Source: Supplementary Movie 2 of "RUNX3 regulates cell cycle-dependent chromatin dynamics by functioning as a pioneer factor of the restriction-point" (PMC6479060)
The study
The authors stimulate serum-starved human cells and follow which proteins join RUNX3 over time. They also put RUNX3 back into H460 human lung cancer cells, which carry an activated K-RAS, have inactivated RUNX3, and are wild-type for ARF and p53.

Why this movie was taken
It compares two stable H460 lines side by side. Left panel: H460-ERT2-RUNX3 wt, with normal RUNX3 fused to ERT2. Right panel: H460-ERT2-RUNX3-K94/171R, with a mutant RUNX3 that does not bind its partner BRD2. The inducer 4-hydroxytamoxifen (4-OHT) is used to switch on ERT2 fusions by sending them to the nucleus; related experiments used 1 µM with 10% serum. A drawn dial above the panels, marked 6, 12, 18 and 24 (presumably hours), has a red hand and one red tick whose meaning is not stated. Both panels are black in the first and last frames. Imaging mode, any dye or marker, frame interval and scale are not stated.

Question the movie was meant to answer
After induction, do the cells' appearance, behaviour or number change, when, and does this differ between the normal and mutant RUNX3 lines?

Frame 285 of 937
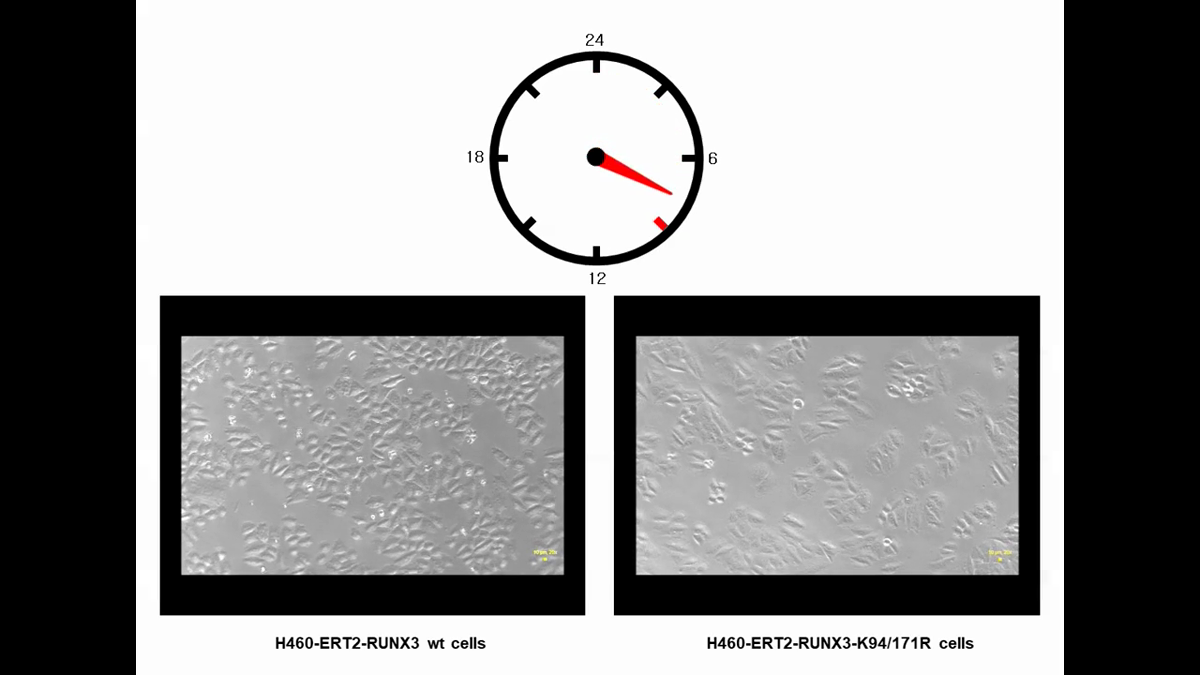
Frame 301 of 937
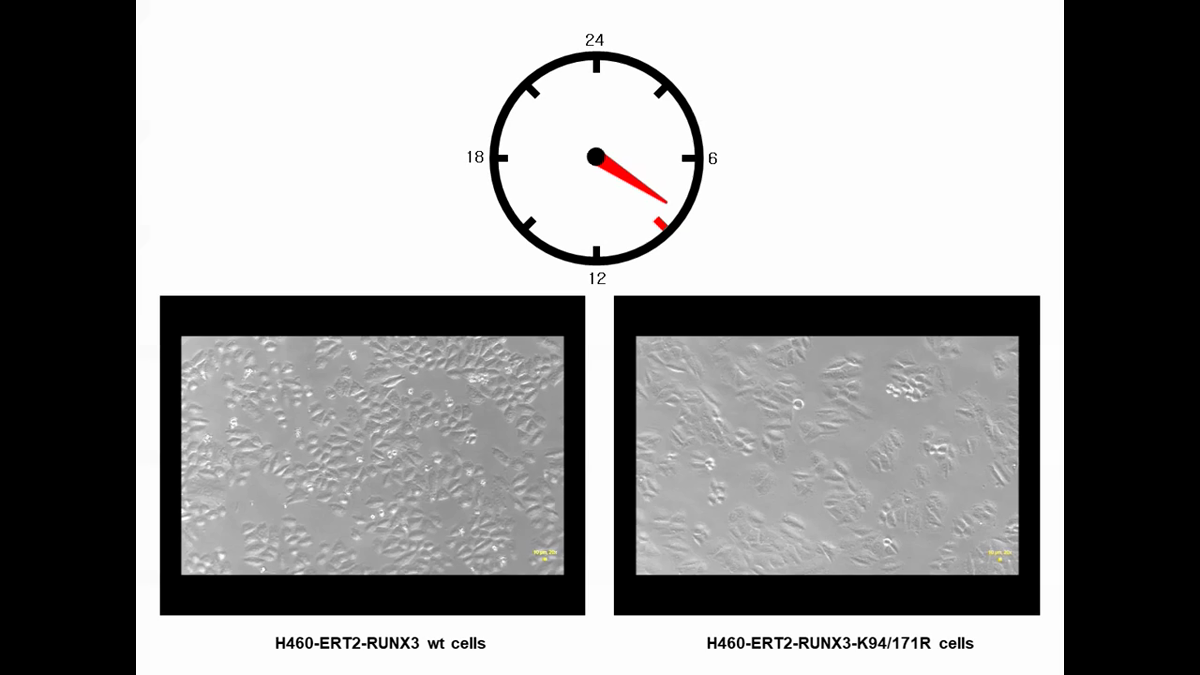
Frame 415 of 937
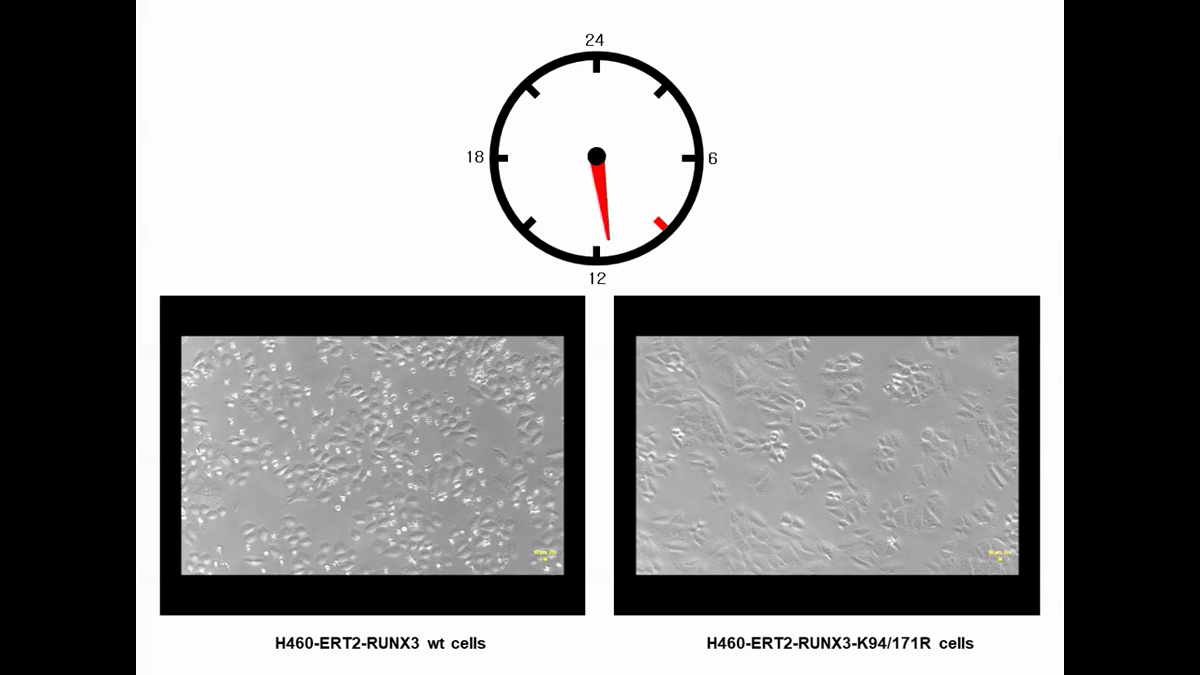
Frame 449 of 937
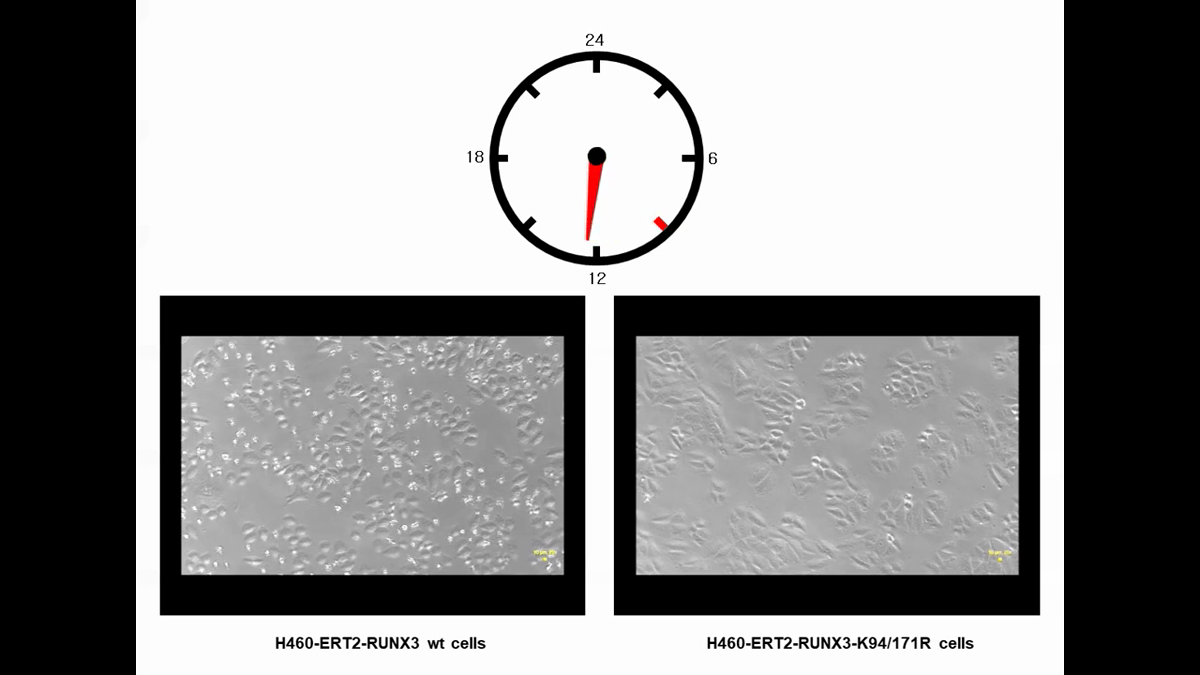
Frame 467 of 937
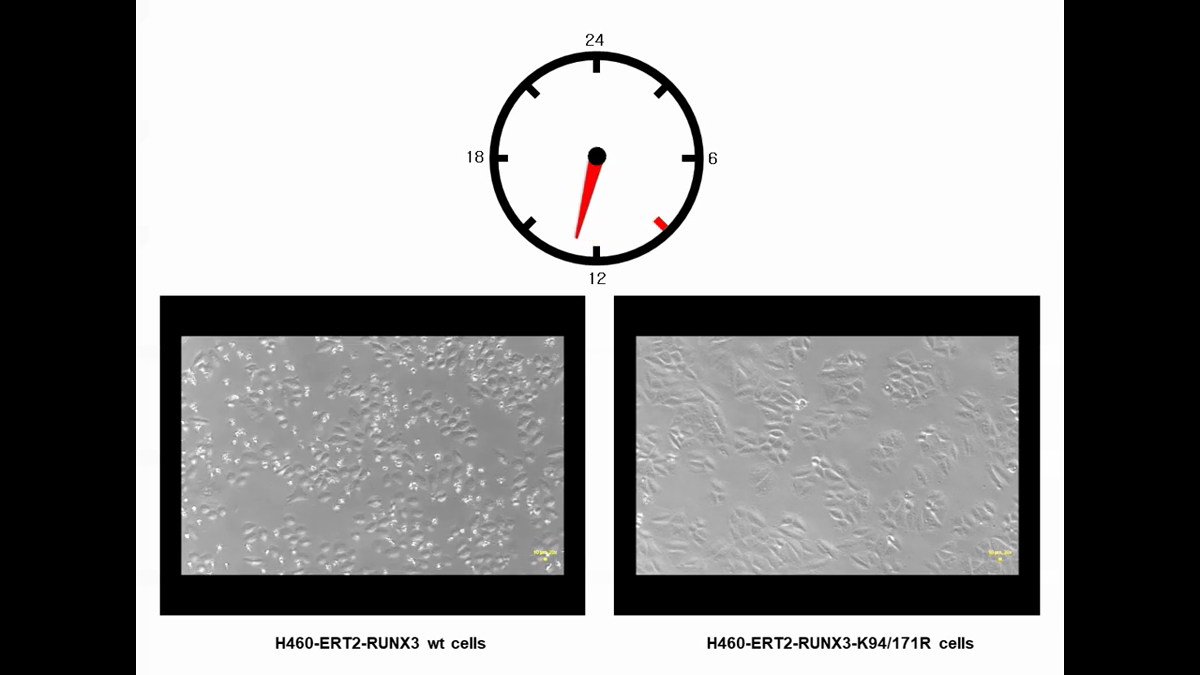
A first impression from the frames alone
The change in wild-type cells is fairly coordinated for a presumably asynchronous culture. Seen: compact bright bodies are scattered at frame 313, clearly more numerous at 339 to 365 and widespread by 391 to 415, a rise over about three hours on the dial. Inference: if cells had to reach the restriction point one by one, onset should be spread over much of a cell cycle. The steep rise suggests that cells in several phases respond, that a slowly rising product reaches a threshold in most of them, or that an outside event hit the culture. The summary emphasises stagger and cell-cycle position. This steep onset is the other half of the picture and strains a simple G1-gated trigger.

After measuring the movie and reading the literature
Cell deaths start together but finish far apart
In one field of lung cancer cells given back RUNX3, few sampled cells collapsed before 9 hours, then they collapsed one by one at a roughly steady rate: 26 of 74 between 9 and 12 hours, 32 later, and 12 not at all.

When RUNX3 is switched back on in H460 cells, wild-type cells shrink into bright fragments; mutant cells stay flat and divide. The first reader saw this in most of the culture within about three hours. A steep start is there, but 'most' is not: 26 of 74 sampled wild-type sites collapsed at 9-12 h, 32 later and 12 never.

The count of compact bodies rises from 42 at 6-8 h to 104 at 11-12 h and then flattens. The flattening misleads, because bodies fade while intact cells keep dying. Two hand-read samples show this. Before 9 h, 4 of 74 sites had collapsed. Afterwards hazard jumped to about 0.12 per hour and stayed between 0.06 and 0.12. None of 12 shuffled mutant sites collapsed. A sharp peak and second burst in my first, unevenly spaced reading are withdrawn. No drift or grey jump occurs at 8-12 h.

A shared start needs no special trigger. The paper shows RUNX3 outside the nucleus at 4 h and inside at 8 h, with ARF and p53 by then, and most listed apoptosis genes higher at 16 h than at 8 h. I infer that this common delay, then cell-to-cell variation, gives the curve; no reporter tests that. Spread after one trigger is known for TRAIL.

The movie therefore neither supports nor refutes a G1-gated trigger. Related assays used serum starvation, which synchronised H460 poorly, and many cells divide early in the movie, so a mixed culture is likely. Dividing families tended to die late: 2 of 13 by 12 h, against 17 of 36 sites in one sample (p = 0.053) but 11 of 32 in the other (p = 0.29). That is a lead only. No fixed interval after mitosis appeared.

Three measurements sit awkwardly. The mutant count also rises briefly, 22 to 32, at 9-12 h; strips show mutant divisions then, and no collapse among 12. Neighbouring sites change at more similar times than chance, though with a detector that failed its control. And 45 of 74 sites had collapsed by 16 h, while Annexin staining gives 26% then, and the text puts the start at 16 h. Handling, siRNA transfection, lost fragments or a different time zero could explain this; the movie cannot decide.

Limits: one field per line, one reader, imperfect blinding, no uninduced wild type, no second usable movie.

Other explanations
1. Synchronisation by serum starvation, about 15% as the main cause of the shared start.
For: related assays starved cells 24 h.
Against: starvation barely moved G1 (48.9 to 49.7%; S 28.4 to 13.1%); many wild-type cells divide in the first 3.5 h. Starvation in the movie is not stated.

2. Cell-cycle phase sets when each cell dies after the delay, about 20% as a modifier. Not established.
For: 2 of 13 dividing families had died by 12 h against 17 of 36 first-sample sites with overlaps removed (p = 0.053).
Against: the second sample gives 11 of 32 (p = 0.29); scoring of families was unblinded, and finding a mitosis requires surviving it. No fixed interval after mitosis: families dividing at 1.8-3.5 h collapsed at about 11 to 18 h or not at all.

3. Outside event such as a toxic or medium effect, about 10%.
For: neighbours change at more similar times than chance (2.4 against 3.5 h, p = 0.0015), weak x trend (rho -0.22), with a non-specific detector and overlapping patches.
Against: no front across tiles, no image jump at 8-12 h, 0 of 12 mutant sites. A well-specific event is not excluded.

4. Counting artefact, under 5% for the rise. The plateau is partly artefact: bodies fade while intact cells keep collapsing.

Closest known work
Nearest: PMC4461398 (passages read). Same: one death trigger, widely spread times of commitment (40 min to 8-12 h), correlated in new sisters, threshold model. Differs: TRAIL and caspase-8, with reporters.
- PMC6303304 (passages read): time to death depends on cycle phase for vincristine, not daunorubicin; the first reader's proposed test in another system.
- PMC7062090 (passages read): models p53-threshold killing as a first-passage time; theory, and cites experiments on a rising p53 threshold.
- PMC6479060 (source, opened): same cells, bulk time points.
- PMC10000377 (passages read): the group's review; no single-cell timing in them.
- PMC10605764 (word search inside, no match; abstract opening only): Runx3 restoration in mouse lung.

What is left: the distribution of collapse times for RUNX3 return in H460, one field.

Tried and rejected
- Lax brightness count and contrast: do not isolate dead cells.
- Automatic collapse time: fails the mutant control.
- Covered-area step at 12.5 h: illumination flicker.
- Sharp 10-12 h peak and second burst at 14.5-18.5 h: read from uneven columns; even columns give a roughly steady rate.
- First-sample count of 44: two sites dropped as likely duplicates (sites within about 8 px, or the same collapse seen in two strips).
- First mitosis test (20 of 44 against 2 of 13, p = 0.06): sites overlapped the families; redone without overlap (p = 0.053) and against the new sample (p = 0.29).
- Spatial wave: weak trend, no front.

